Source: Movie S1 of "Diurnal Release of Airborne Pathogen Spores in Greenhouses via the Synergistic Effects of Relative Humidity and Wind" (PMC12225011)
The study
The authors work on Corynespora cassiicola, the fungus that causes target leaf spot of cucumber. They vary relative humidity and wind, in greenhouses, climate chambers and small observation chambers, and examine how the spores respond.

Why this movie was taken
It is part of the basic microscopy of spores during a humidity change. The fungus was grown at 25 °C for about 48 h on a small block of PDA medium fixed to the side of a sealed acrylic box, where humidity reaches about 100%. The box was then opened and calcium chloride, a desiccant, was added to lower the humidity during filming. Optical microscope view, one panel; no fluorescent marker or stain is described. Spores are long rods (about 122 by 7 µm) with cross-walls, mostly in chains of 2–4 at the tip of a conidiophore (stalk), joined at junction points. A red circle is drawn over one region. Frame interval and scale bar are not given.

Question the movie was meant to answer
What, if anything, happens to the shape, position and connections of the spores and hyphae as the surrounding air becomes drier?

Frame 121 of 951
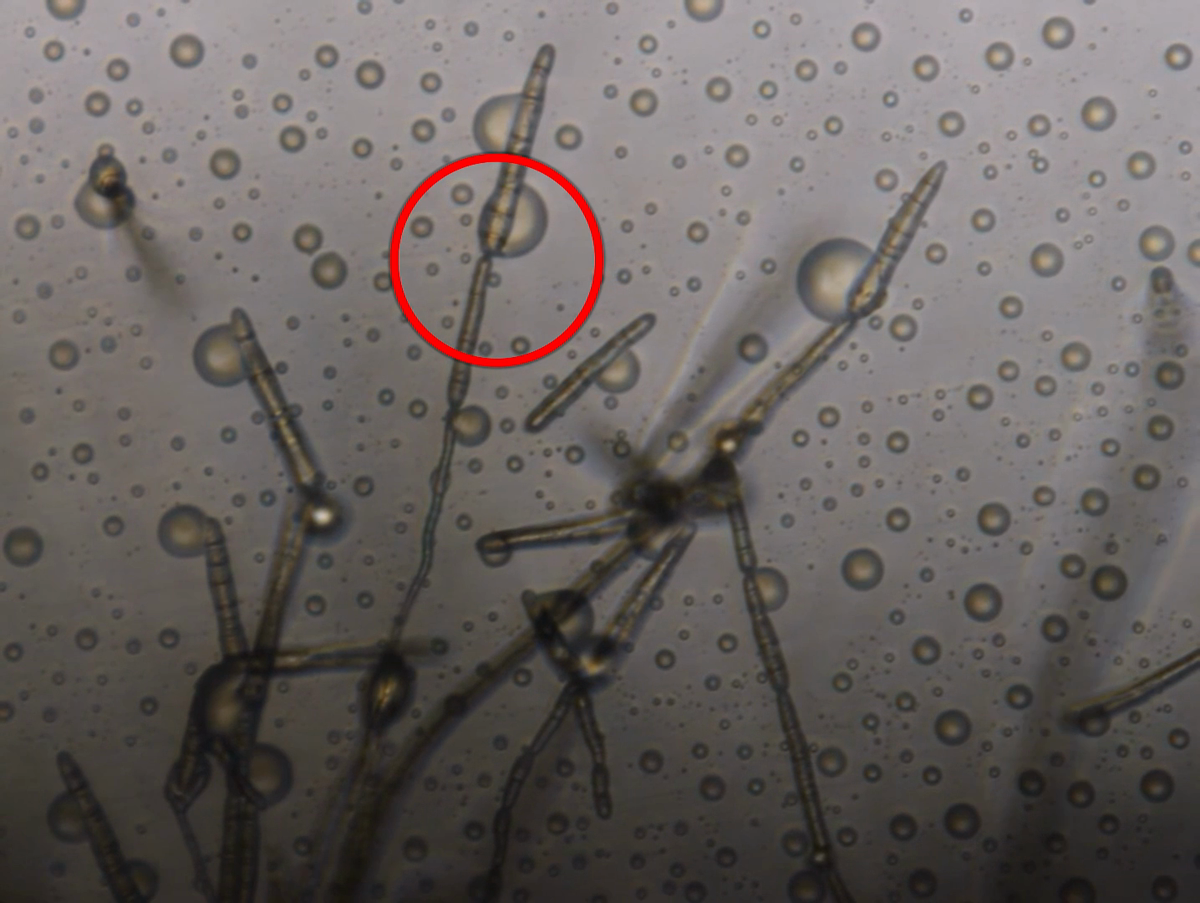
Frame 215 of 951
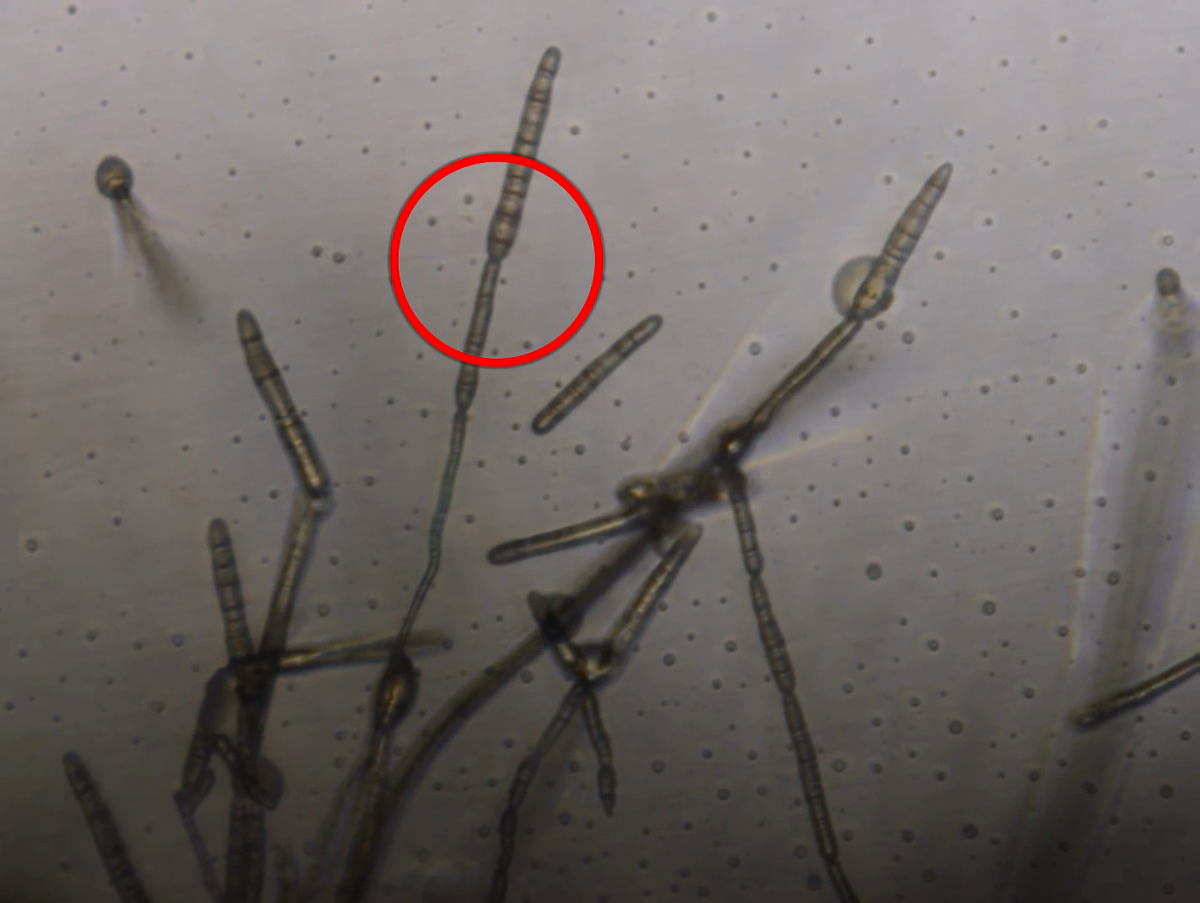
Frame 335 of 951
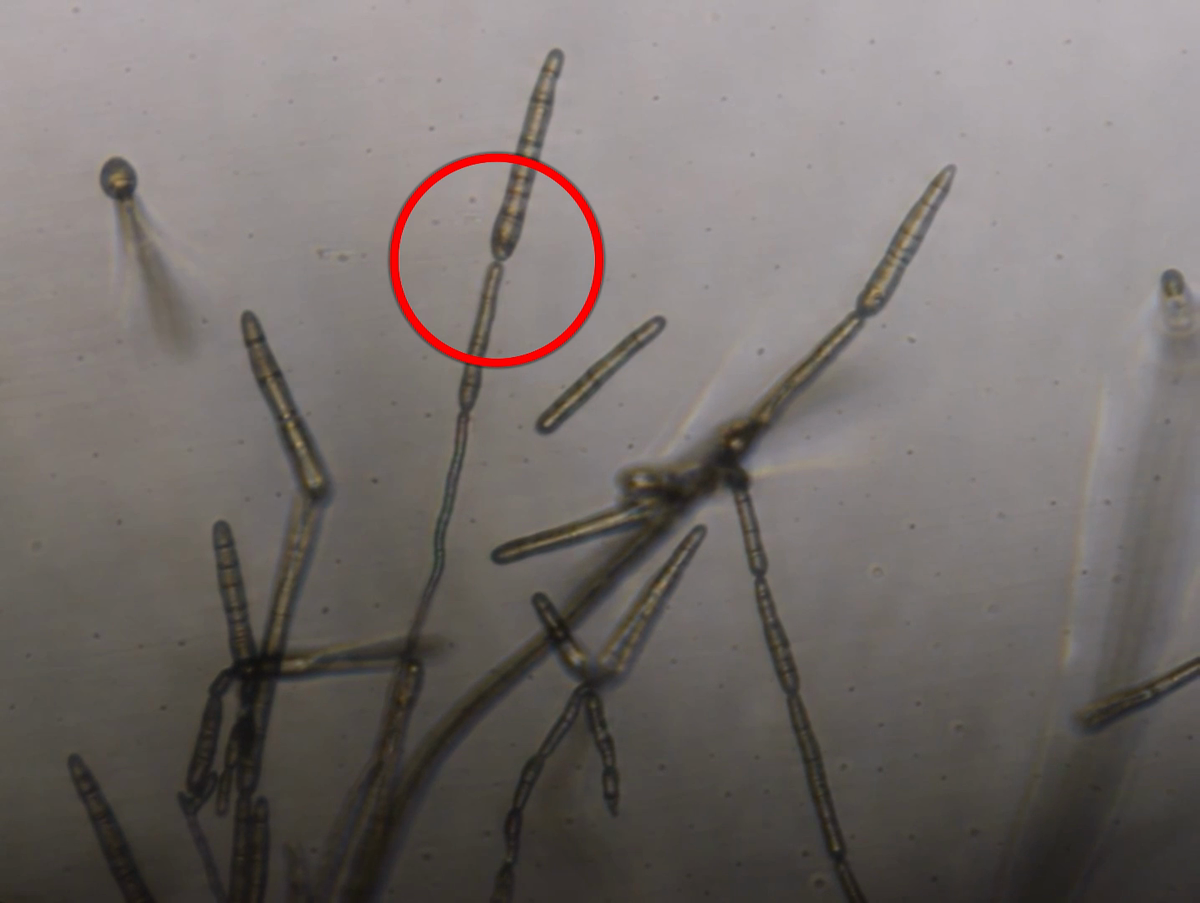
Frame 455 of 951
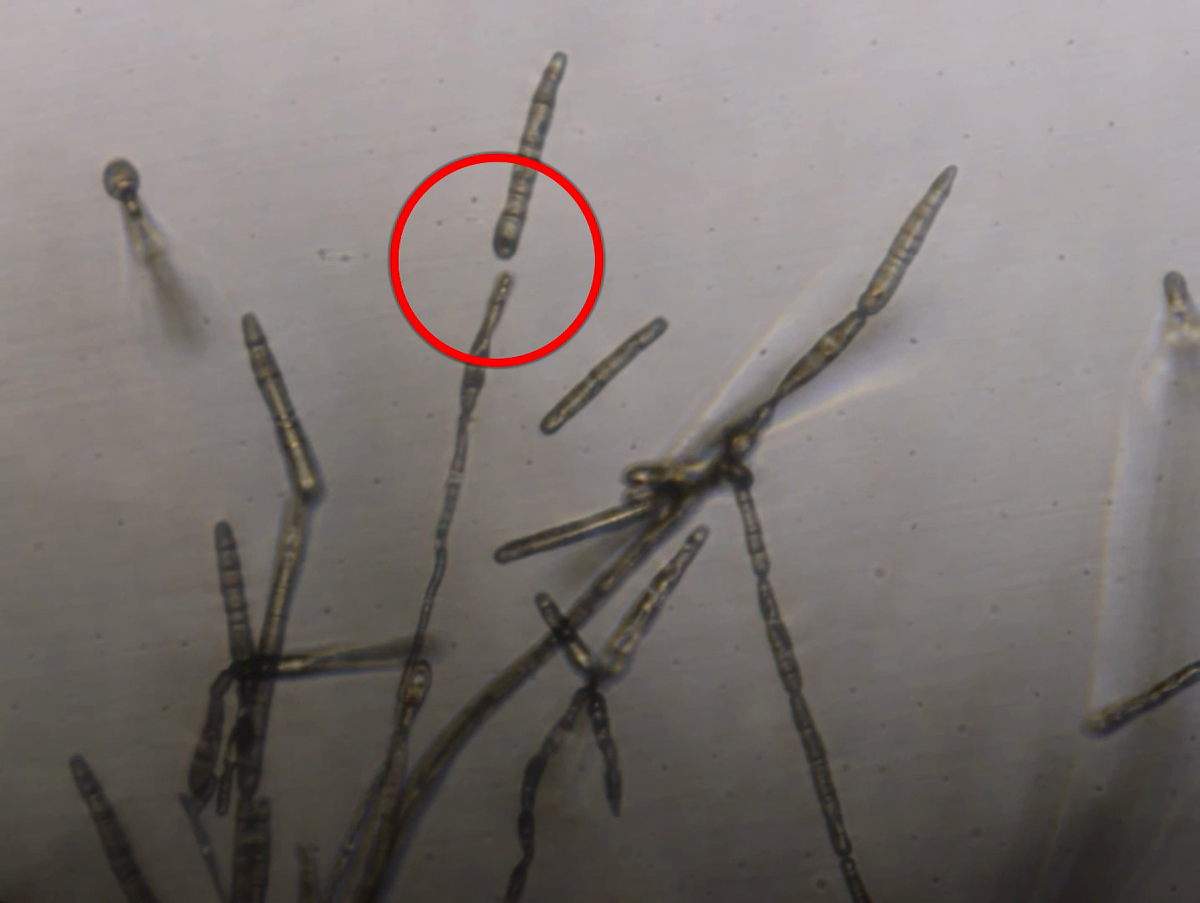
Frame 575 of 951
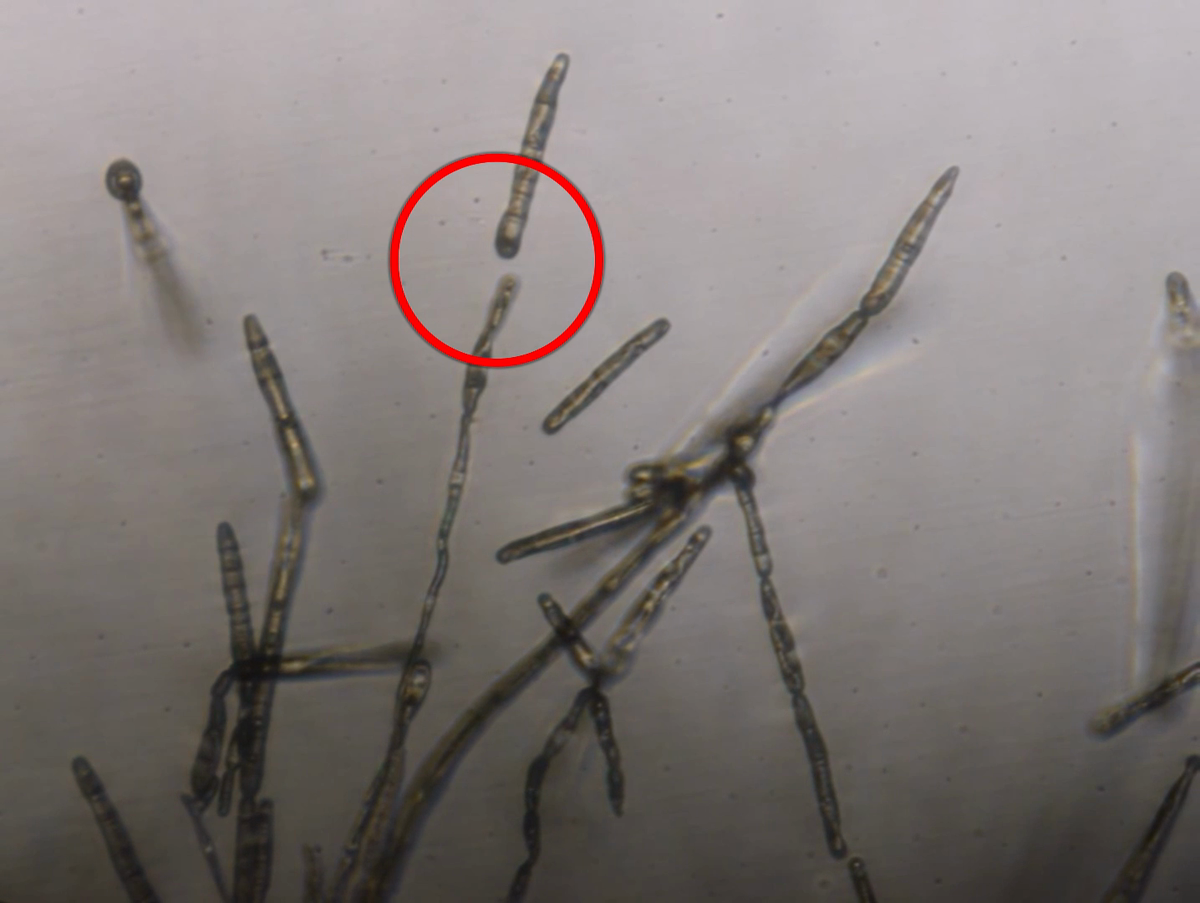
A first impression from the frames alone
A smooth rod-shaped conidium becomes a ribbon with alternating broad and very narrow stretches, possibly twisted. Seen: the spore is an even rod up to about 335, pinches near its base by about 381, and by 408-462 shows a broad lozenge between narrow waists with edges that seem to cross. The form then persists. Inference: a collapsed tube seen alternately face-on and edge-on would look like this if it twisted, which would put torque on the junctions at both ends. Buckling in different planes between cross-walls is the alternative. Torsion would load a joint differently from simple shortening and could explain how drying swings or snaps spores.

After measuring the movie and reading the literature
Drying fungal chain segment buckles unevenly
As the air dries, one smooth segment beneath a spore buckles into a narrow waist beside a broad stretch; collapse of the wall between cross-walls is the likelier reading, but a twist was neither shown nor excluded.

The tests that would separate twisting from local collapse, a three-dimensional view and a surface mark at each end of the segment, cannot be made on these movies. An automated marker on the terminal spore ran against its search window and is withdrawn; by eye the same spot may shift from about 0.61 to 0.50 of the spore's width, which would allow a small turn.

The change of shape itself is real, in one segment. It is a smooth rod until about frame 345, pinches near its base, shows an oblique crease, and by 409-463 has a narrow waist beside a broad lozenge that lasts to the end. The waist falls to 0.56 of its earlier width, half-way at 355; the lozenge widens by 22-23%, half-way at 389-399, and ends wider than the wet rod. The terminal spore does not widen over those frames, so blur is not the cause. Flattening, seen edge-on at the waist and face-on at the lozenge, is a reasonable inference from outlines, but it is not seen directly.

A stalk in Movie S3 takes a similar form. Its two clearly measured broad places lie at cross-bands and roughly keep their width, while a stretch between them narrows from 9.8 to about 7 px. A particle on it stays on the same edge. This suggests cross-walls hold the tube open while the wall caves in between them. Part of the narrowing coincides with the stalk coming into focus, and the axis was hand-placed. Botrytis conidiophores in Movie S6 appear to fold cell by cell (by eye). Movie S2 is beaded from the start, Alternaria shows nothing similar in overview, and Movie S8 is too coarse.

The main segment differs from S3: its lozenge widens, and no clear cross-wall separates lozenge from waist. I therefore favour cell-by-cell collapse at about 60% and leave torsion at about 27%. No torque on the joints is shown.

The authors already report that spores and hyphae wrinkle and twist and that chains contract and twist. They do not, in the passages read, describe this geometry. Flattening of drying hyphae is known in lichens (PMC12536064). What remains is a measured example of a known kind of drying collapse, of modest interest.

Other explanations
1. Torsion of a flattened tube (about 27%). For: oblique crease, narrow and broad views side by side, lozenge wider than the wet rod, and the authors' word 'twisted'. A by-eye reading of a dark spot at the terminal spore's base gives a shift from about 0.61 to 0.50 of the spore's width between 301 and 463, which could be a turn of some ten degrees. Against: the S3 particle does not change sides. A local twist cancelled elsewhere, or rotation at the hidden base, is open.
2. The segment rolling so that an already flattened body shows another face (about 9%). For: broadening follows a narrower phase. Against: the end next to the spore keeps its width.
3. Focus, lighting or overlap artefact (about 4%). For: the base overlaps blurred material. Against: terminal-spore width does not rise; the form lasts 500 frames.
Identity caveat: whether the segment is a conidium or the end of a conidiophore cannot be settled here.

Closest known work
PMC12225011 (source paper, opened) is nearest: same movie; wrinkling, contraction and twisting on drying are reported. What is left: the width measurements, the order (waist, then lozenge 35-45 frames later) and the resemblance to S3.
PMC12536064 (lichen desiccation, opened by passages): hyphae gradually shrink until completely flattened. Same kind of wall collapse; different tissue, no live filming of one segment, no alternating widths.
PMC9867426 (Venturia, abstract listing only, not opened): melanin-poor conidia often wrinkled when dry; different species, no ribbon form.
The paper's references 28 and 29 on drying discharge could not be opened. Eight searches found nothing closer in open text.

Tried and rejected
Withdrawn: the automated terminal-spore spot position (0.59-0.61 of width at 361-521). Its axial position sat at or near the edge of the search window (18.0-19.75 against a limit of 20), and at 301-341 and from 541 it sat on the other edge, so it does not test rotation. Blur as cause: rejected. Frame splice: no large jump in 353-463. Loose-spore width control failed. Late terminal-spore widths (from 815) unreliable because the spore leaves the axis. The reader's pinch at 'about 381' is late: half-formed by 355. Handedness was not measured.

